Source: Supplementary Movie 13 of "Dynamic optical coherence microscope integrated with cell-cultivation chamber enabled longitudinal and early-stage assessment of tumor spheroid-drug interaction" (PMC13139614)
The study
The authors place a small cultivation chamber (37 °C, 5% CO2) under an OCT microscope and image human breast cancer (MCF-7) spheroids, untreated or given doxorubicin, tamoxifen or paclitaxel, without labels for about four days.

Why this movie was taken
It is the untreated control in the high-time-resolution series, in which one spheroid (seeded with 1000 cells, grown five days, then moved to a flat-bottom well) was imaged automatically every 30 min for 100 h. Each frame is a cut-away 3D rendering; volumes were shifted to centre the spheroid. Left: OCT intensity (grey, structure). Middle: LIV, the variance over time of the OCT signal. Right: OCDS, how fast the signal decorrelates. Both are label-free measures of motion inside the tissue: green is high, red is low. Earlier work by the authors linked low values to dead cells and high values to living cells. The clock is in hours. No scale bar; the scanned field was 1 x 1 mm.

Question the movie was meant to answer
How do the shape of an untreated spheroid and its LIV and OCDS patterns behave over 100 h, when sampled every 30 min?

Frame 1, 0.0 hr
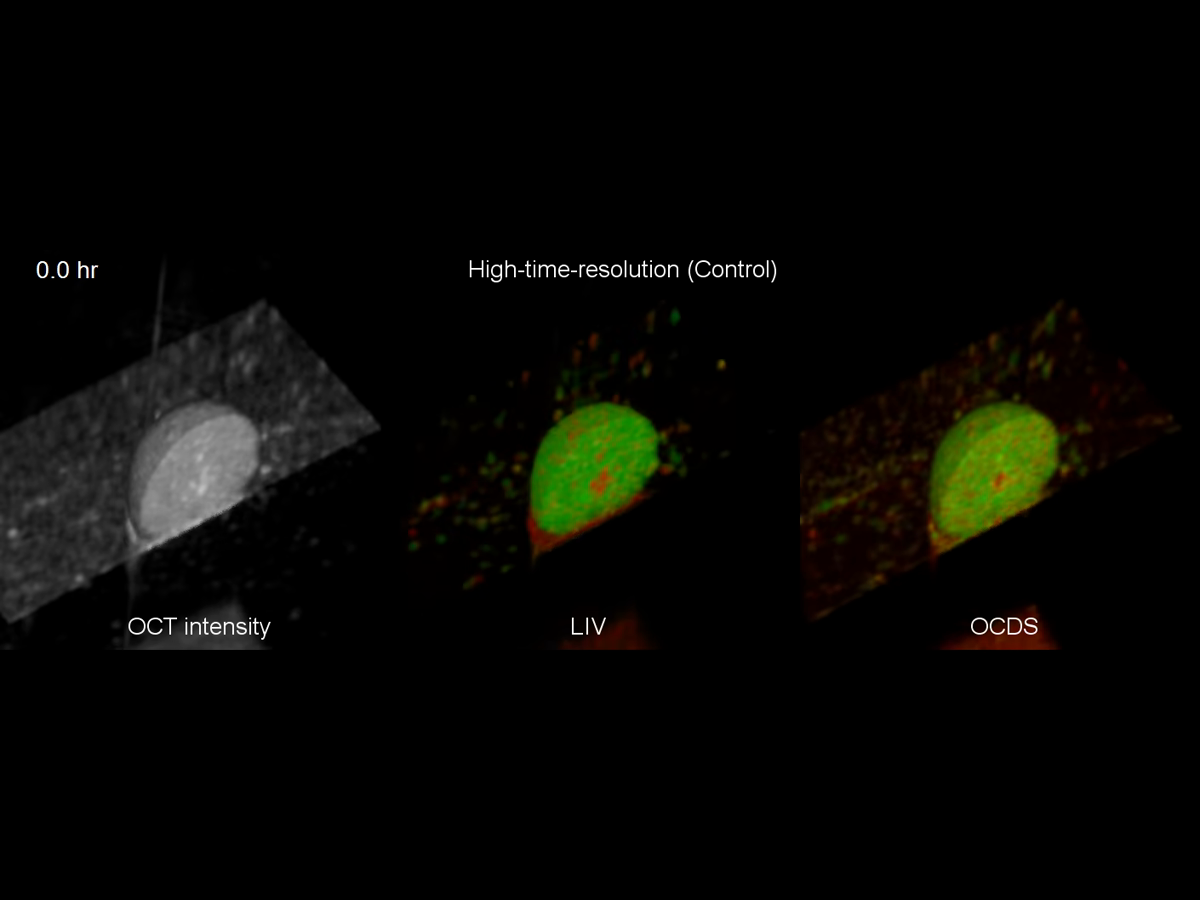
MCF-7 breast cancer cells, bound to one another largely through E-cadherin, have built this compact spheroid, a small avascular tumor model. With no vessels, its cells depend on diffusion: oxygen and nutrients enter from the medium and waste leaves the same way, so in spheroids generally the outer cells fare best and the core is the first to starve and die. Living cells keep organelles, vesicles and cytoskeleton moving with ATP-driven motors, which makes the scattered light fluctuate; LIV reports how strongly it fluctuates and OCDS how fast it decorrelates. With no drug present, the coming 100 h test how growth, crowding and diffusion limits alone reshape this activity.

At the start the spheroid is mostly alive: it is rounded and smooth-edged, and LIV is high across nearly the whole cut face. A small, irregular low-LIV patch lies near the centre, with a smaller low-OCDS spot at the same place and brighter scattering in the intensity view. Probably a few core cells are already dying or dead after five days of growth, though quiet but living cells could also give low values. The low-LIV band beneath the spheroid is most likely the motionless well floor, and the scattered specks around it are probably loose cells or debris in the medium.

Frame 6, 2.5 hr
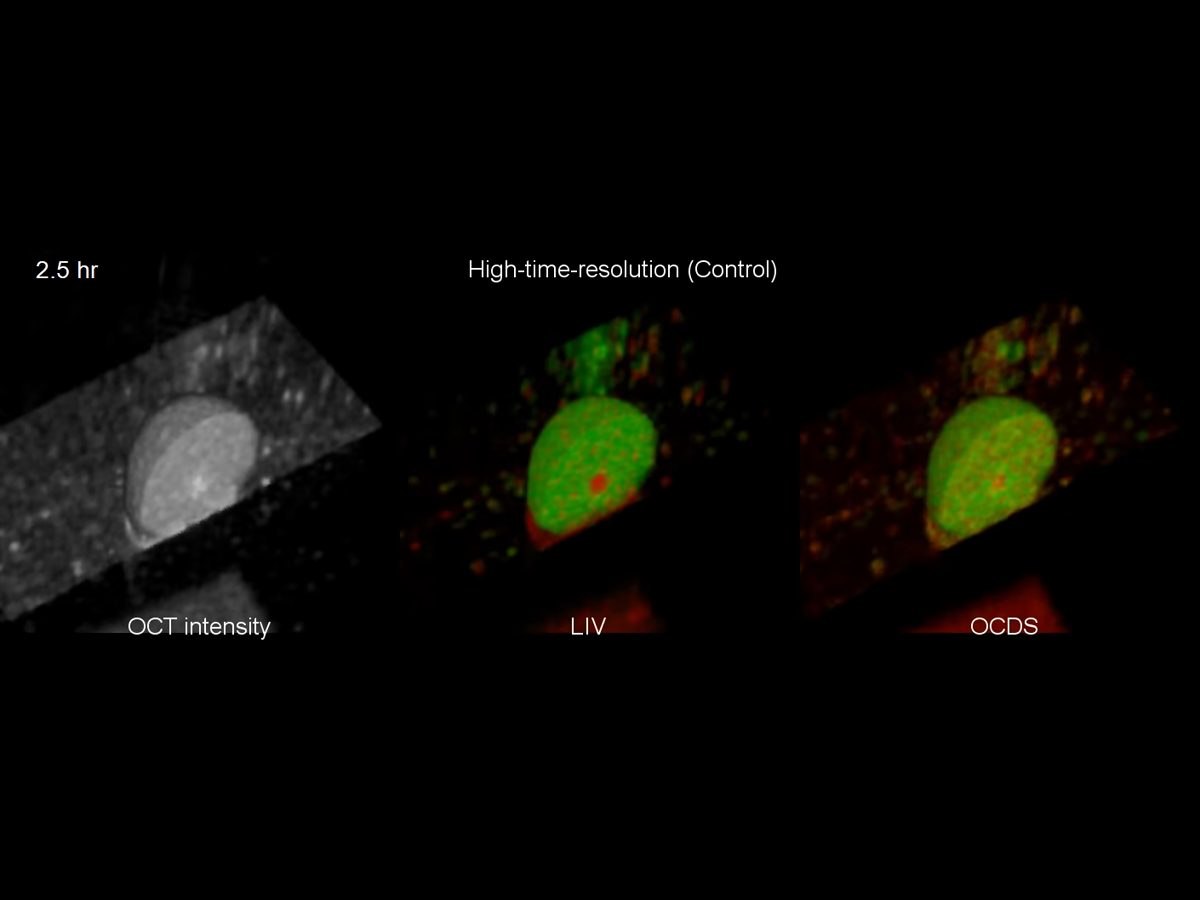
The spheroid stays mostly alive and keeps its smooth outline, while its small quiet core becomes more sharply defined. The irregular low-LIV patch and its fainter satellites draw together over these 2.5 h into one compact, rounded spot, with bright scattering still at the same place. It gains little area, so this looks more like consolidation than spreading death. Probably dying core cells are losing their last organelle motion and packing together as neighbours press in, though a slightly different cut through the core could also sharpen the spot. The matching OCDS spot stays small and flickers, so it neither confirms nor rules this out. MCF-7 cells usually take about a day or more to divide, so little growth is expected yet.

Above the spheroid, a high-LIV haze builds up within the first hour or so and then persists. It may be shed debris or particles drifting in the medium; an optical effect is also possible, so it should not be read as living tissue.

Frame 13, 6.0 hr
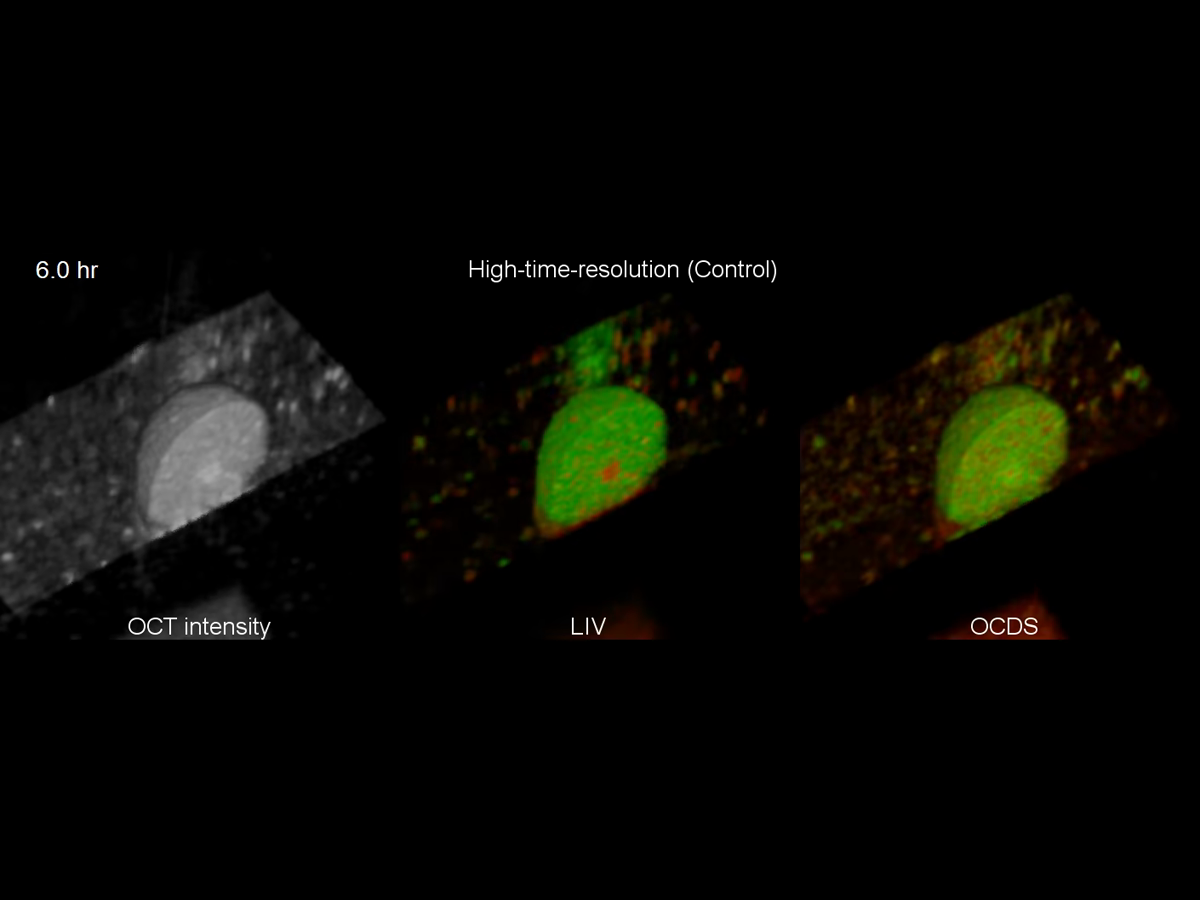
The spheroid holds a near-steady state: most of its cells keep up their internal motion, and the quiet core neither spreads nor disappears. LIV stays high from the rim to the edge of that core, so oxygen and nutrients probably still reach most of the tissue. The outline remains smooth, with no clear growth or shedding of cells, as expected for a few hours in a slowly dividing line.

The low-LIV core keeps roughly the same size but turns ragged again, and a small satellite nearby comes and goes. This weakens my earlier reading of consolidation: the rounded spot at 2.5 h was probably fluctuation or a slightly different cut through an irregular cluster.

The matching low-OCDS spot has largely faded by 6 h, although scattering there stays bright. The core signal therefore fluctuates weakly but not especially slowly. Some core cells may be stressed or dying yet still moving inside, or residual motion may persist among dead remnants; these frames cannot separate the two.

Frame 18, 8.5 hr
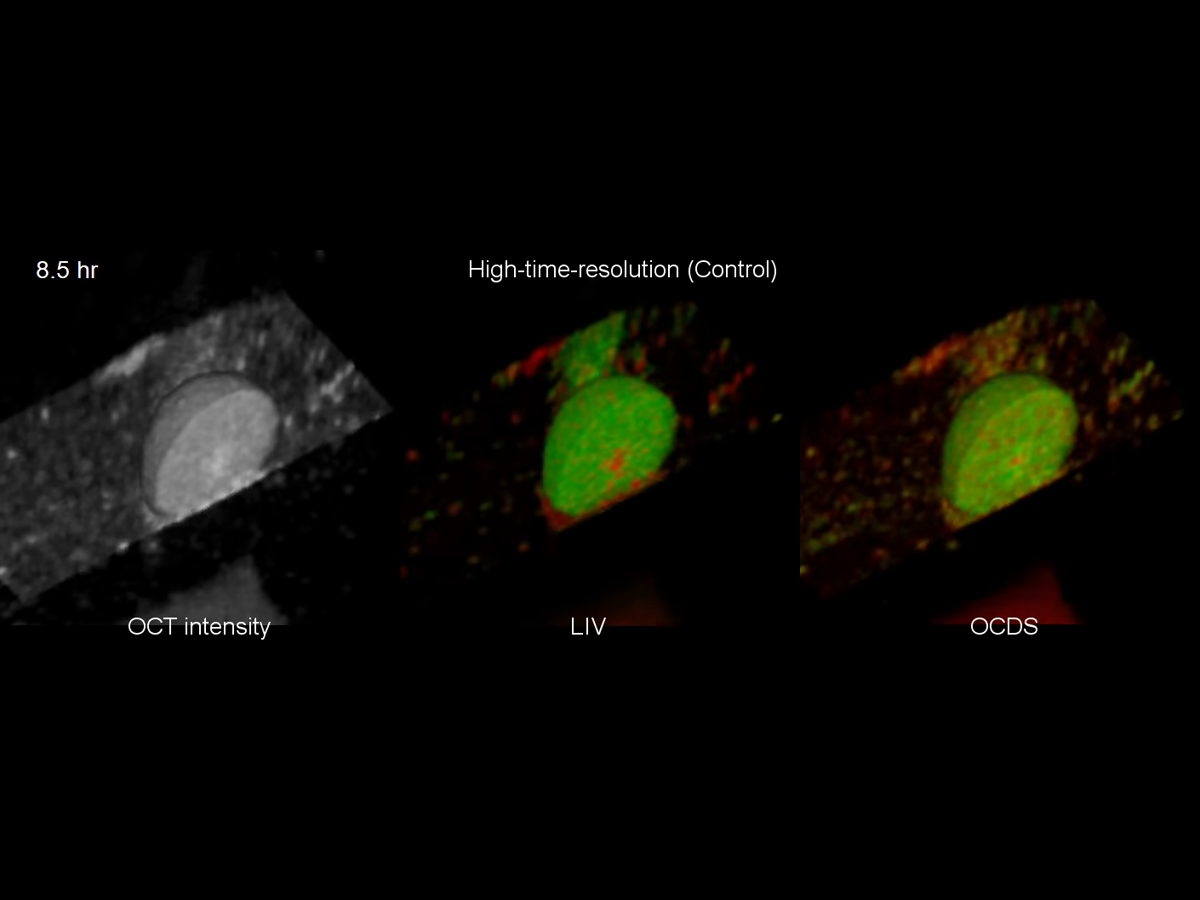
The spheroid remains in near-steady state, with most cells still active inside and no sustained growth of the quiet core. LIV stays high out to a smooth rim, so supply by diffusion probably still meets demand across most of the tissue.

The low-LIV core is ragged throughout, nearly fades at 8.0 h, then returns in the same place at 8.5 h with a few satellites. Core cells are unlikely to have died and revived within an hour. The low-LIV clump outside the spheroid also shifts toward higher values at 8.0 h, so a brief disturbance or motion of the whole sample probably raised the readings. The return to one place supports a lasting cluster of stressed, dying or dead cells, while OCDS shows only a faint low speck there.

The outside clump, brightly scattering, becomes more prominent from about 7 h. It is probably gathering debris or dead cells; their source is not visible.

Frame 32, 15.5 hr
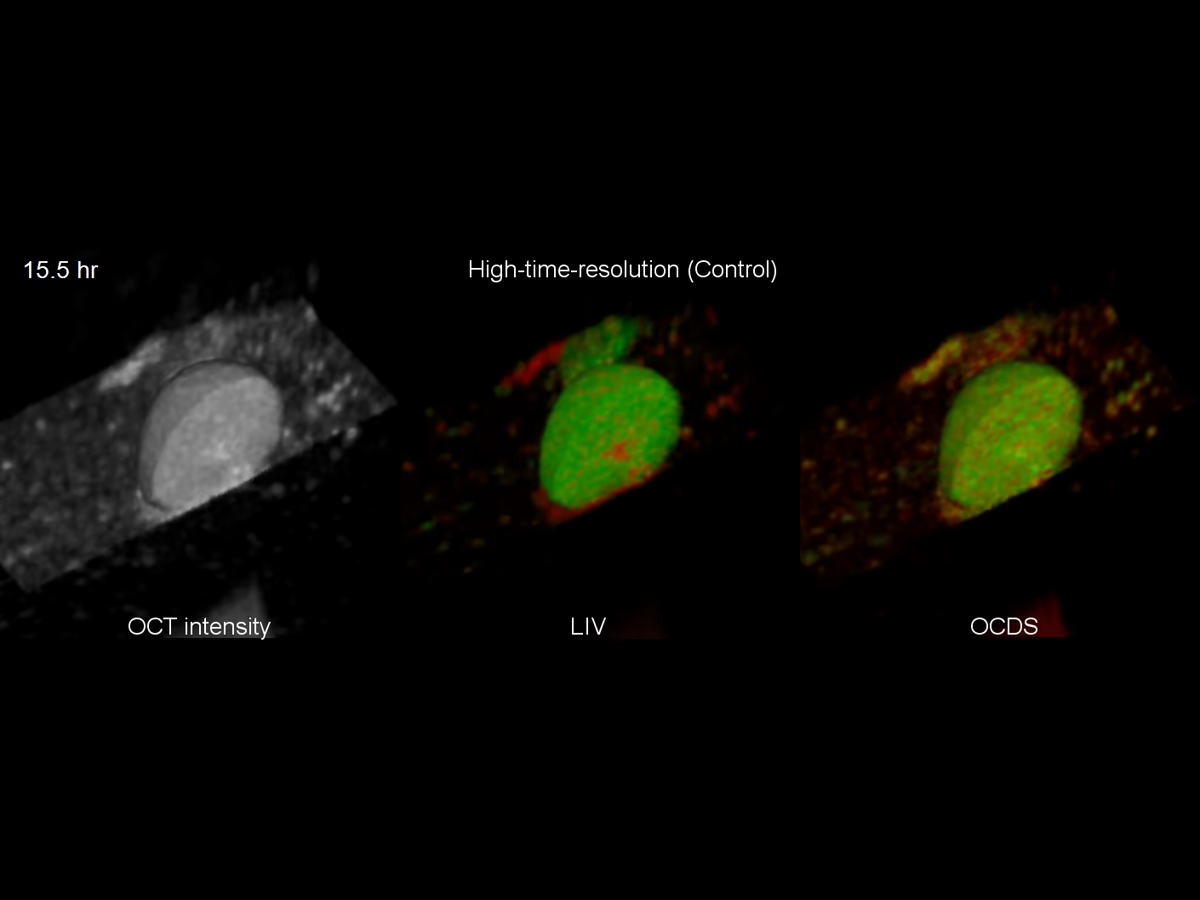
The spheroid has begun to grow while its cells stay active. From about 9 h its outline widens and rises gradually, gaining about 7% across by 15.5 h without losing its smooth edge, whereas it hardly changed before. That is plausible for MCF-7 cells dividing about once a day or slower and held together by their junctions. Swelling or a slight change in how the spheroid sits could also contribute, and no single division is resolved.

The low-LIV core stays in place beneath the same patch of bright scattering. It shrinks and weakens around 13 h, then is ragged again by 15.5 h, with no net spread. Growth has therefore not yet visibly enlarged the region where supply fails. OCDS loses its faint core speck and shows only scattered mottling, so weak signal fluctuation marks the core without any matching fall in OCDS.

The outside clump keeps its low LIV while its OCDS wavers, as inert debris with a little drift might. This favours debris over living cells, but does not prove it.

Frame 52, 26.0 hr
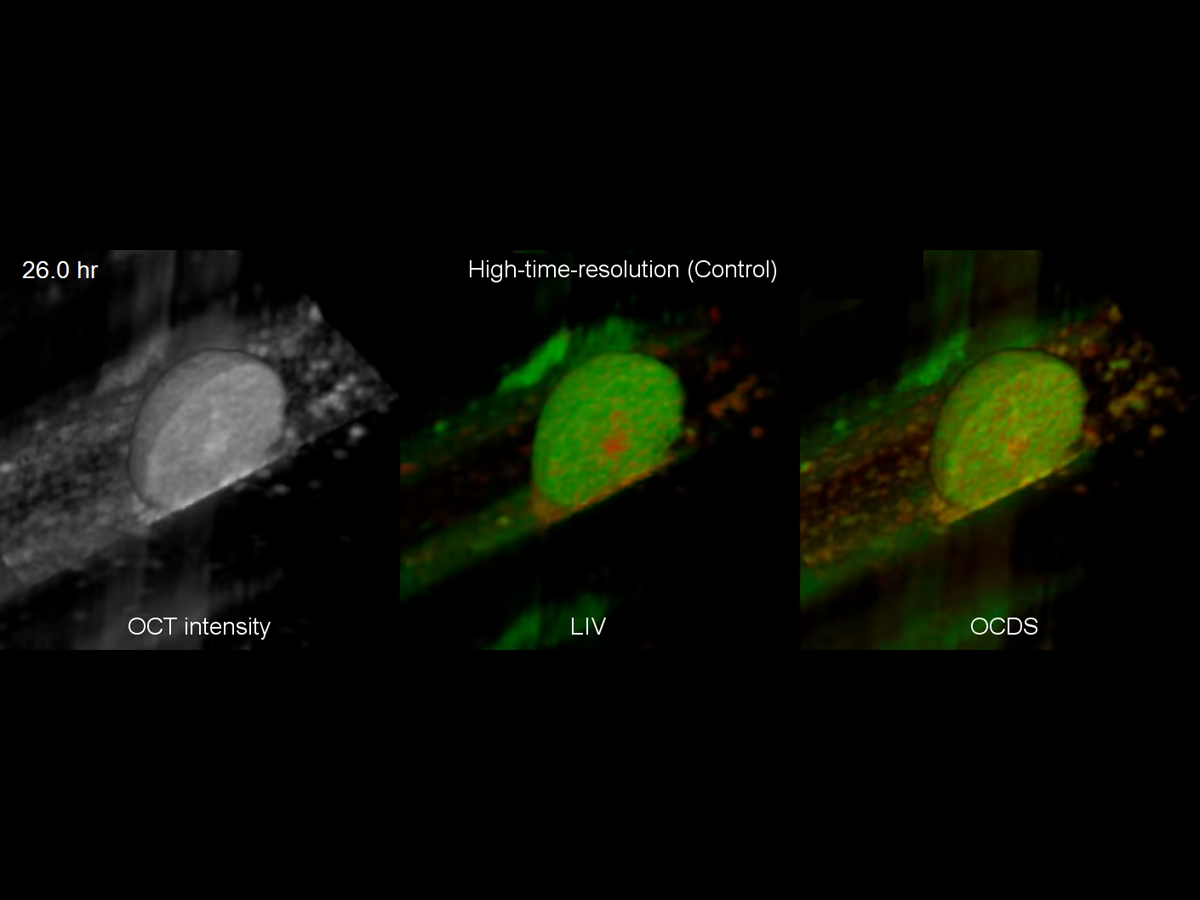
The spheroid keeps growing while its quiet core now begins to spread. Its smooth outline widens steadily, by nearly a tenth across since 15.5 h. This continued trend strengthens the growth reading, probably cell division outpacing loss, though swelling or slight settling could still contribute.

The low-LIV patch, unchanged in size until about 18 h, roughly doubles in area by 22-26 h, although its outline stays ragged and varies between time points. More central cells are therefore losing internal motion, as expected if growth lengthens the supply path and the centre begins to starve. A low-OCDS speck also returns there at 22.5 h, fades at 24.5 h, when OCDS also rises along the base and in debris outside, and reappears at 26 h. The fade is thus probably a disturbance rather than recovery, but the speck is still too faint to establish a lasting change.

At 26 h, streaks cross even the empty medium and the outside clump turns high in LIV and OCDS; this is probably a motion or optical disturbance, not debris coming alive.

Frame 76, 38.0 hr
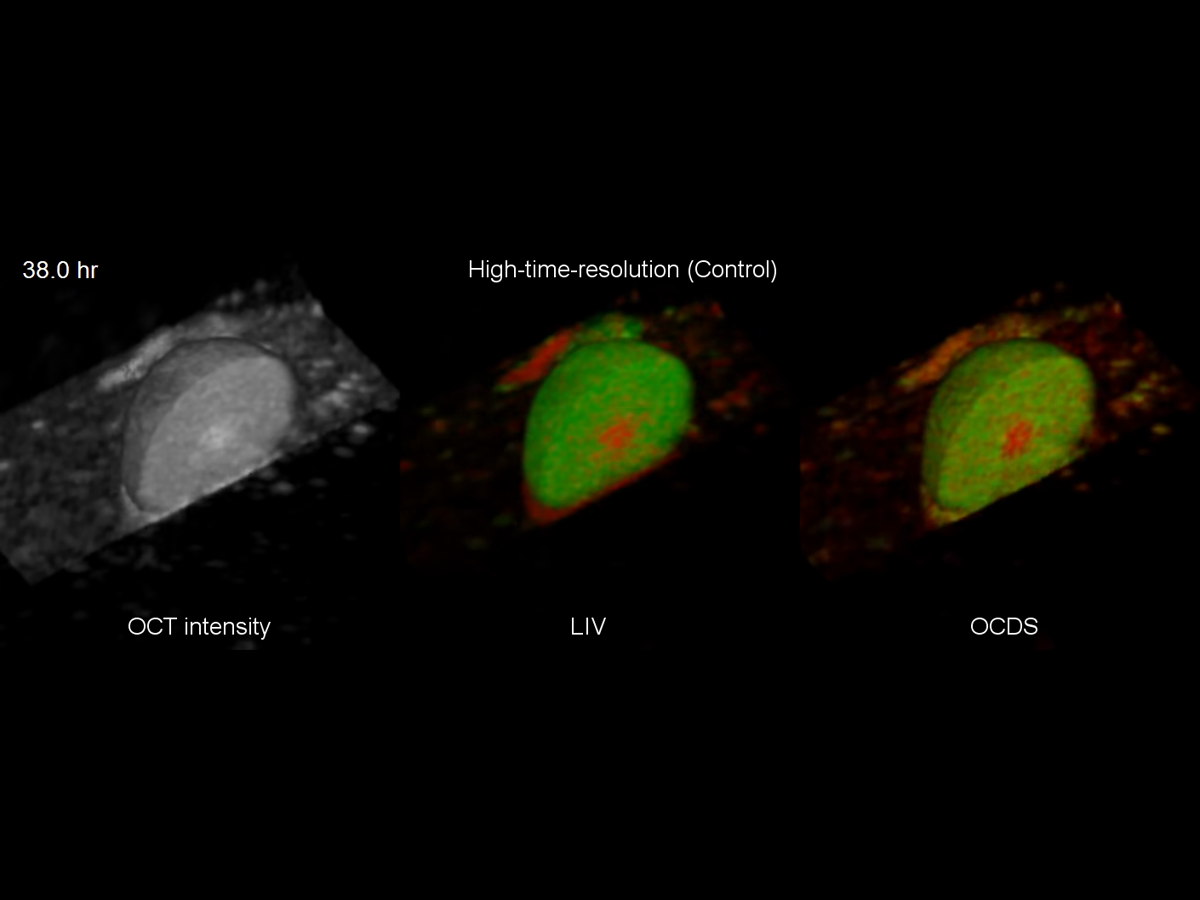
The spheroid's core now reads low in OCDS as well as LIV, while the tissue around it stays active and keeps growing. The low-OCDS speck, faint at 28 h, becomes a solid patch by 30 h and is clearly larger by 38 h. It weakens at 33.5-34 h, but the core's LIV and the LIV of the motionless base rise then too, so that break is probably a disturbance. The low-LIV patch more than doubles in area over the same 12 h, and bright scattering coincides with both.

This agreement makes earlier flicker a less likely explanation: core cells are probably losing the ATP-driven transport of living cells and dying, although quiescent living cells remain possible. Low OCDS need not mean slow motion. In earlier MCF-7 spheroids by this group, low-OCDS centres lost correlation faster than the frame interval could follow, which the authors suspected was necrosis in progress (PMC10505213).

The smooth outline widens by roughly another tenth, with LIV still high in the outer tissue. Cell division probably still outpaces loss. A larger radius lengthens the diffusion path for oxygen and nutrients, so growth itself may be starving the centre, but oxygen is not measured here.

The outside clump is back to low LIV by 28 h and the streaks are gone, supporting a passing disturbance at 26 h.

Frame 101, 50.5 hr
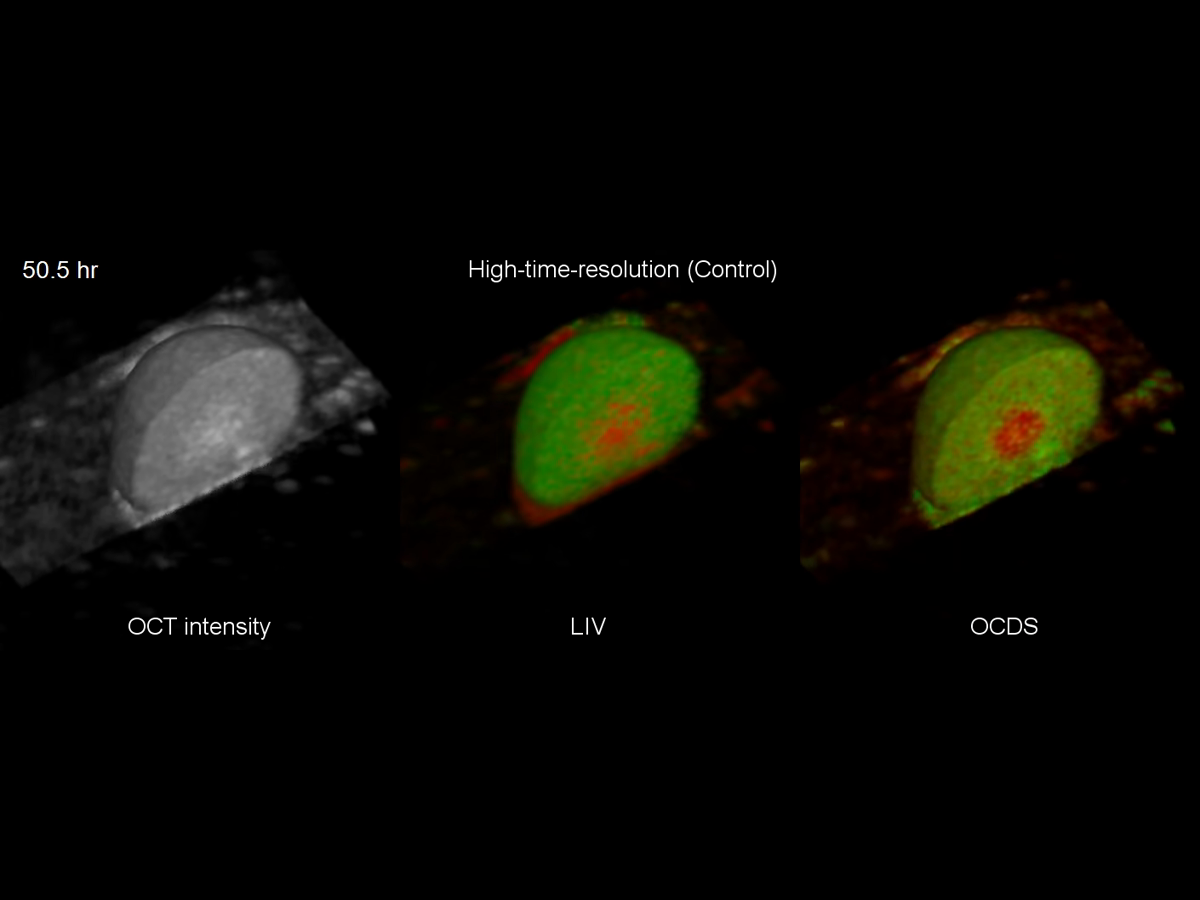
The spheroid's quiet core is now spreading outward rather than just persisting, while the living shell around it keeps growing. The low-OCDS region fades at 39 h and again at 43-43.5 h, but each time LIV rises along the motionless base as well and the core is back within an hour or so; disturbance is likelier than revival. Between these moments it enlarges into a rounded region about half as wide again as at 38 h. This steadiness strengthens the earlier reading that core cells are losing the internal motion of living cells, probably dying.

The low-LIV patch also broadens, by about three-quarters in area, but it fades outward through speckled tissue. Cells at its margin may be stressed to differing degrees along a falling nutrient and oxygen supply, with live and dead cells intermixed; neither is resolved here.

The smooth outline widens by 6-9%, so the core expands far faster in proportion than the spheroid. A diffusion limit predicts this: if a rim of roughly fixed depth can be supplied, most of the added radius goes to the unsupplied centre.

From 48.5 h, OCDS rises at times along the base and in specks outside the spheroid, so this is probably a disturbance or optical effect, not revived cells.

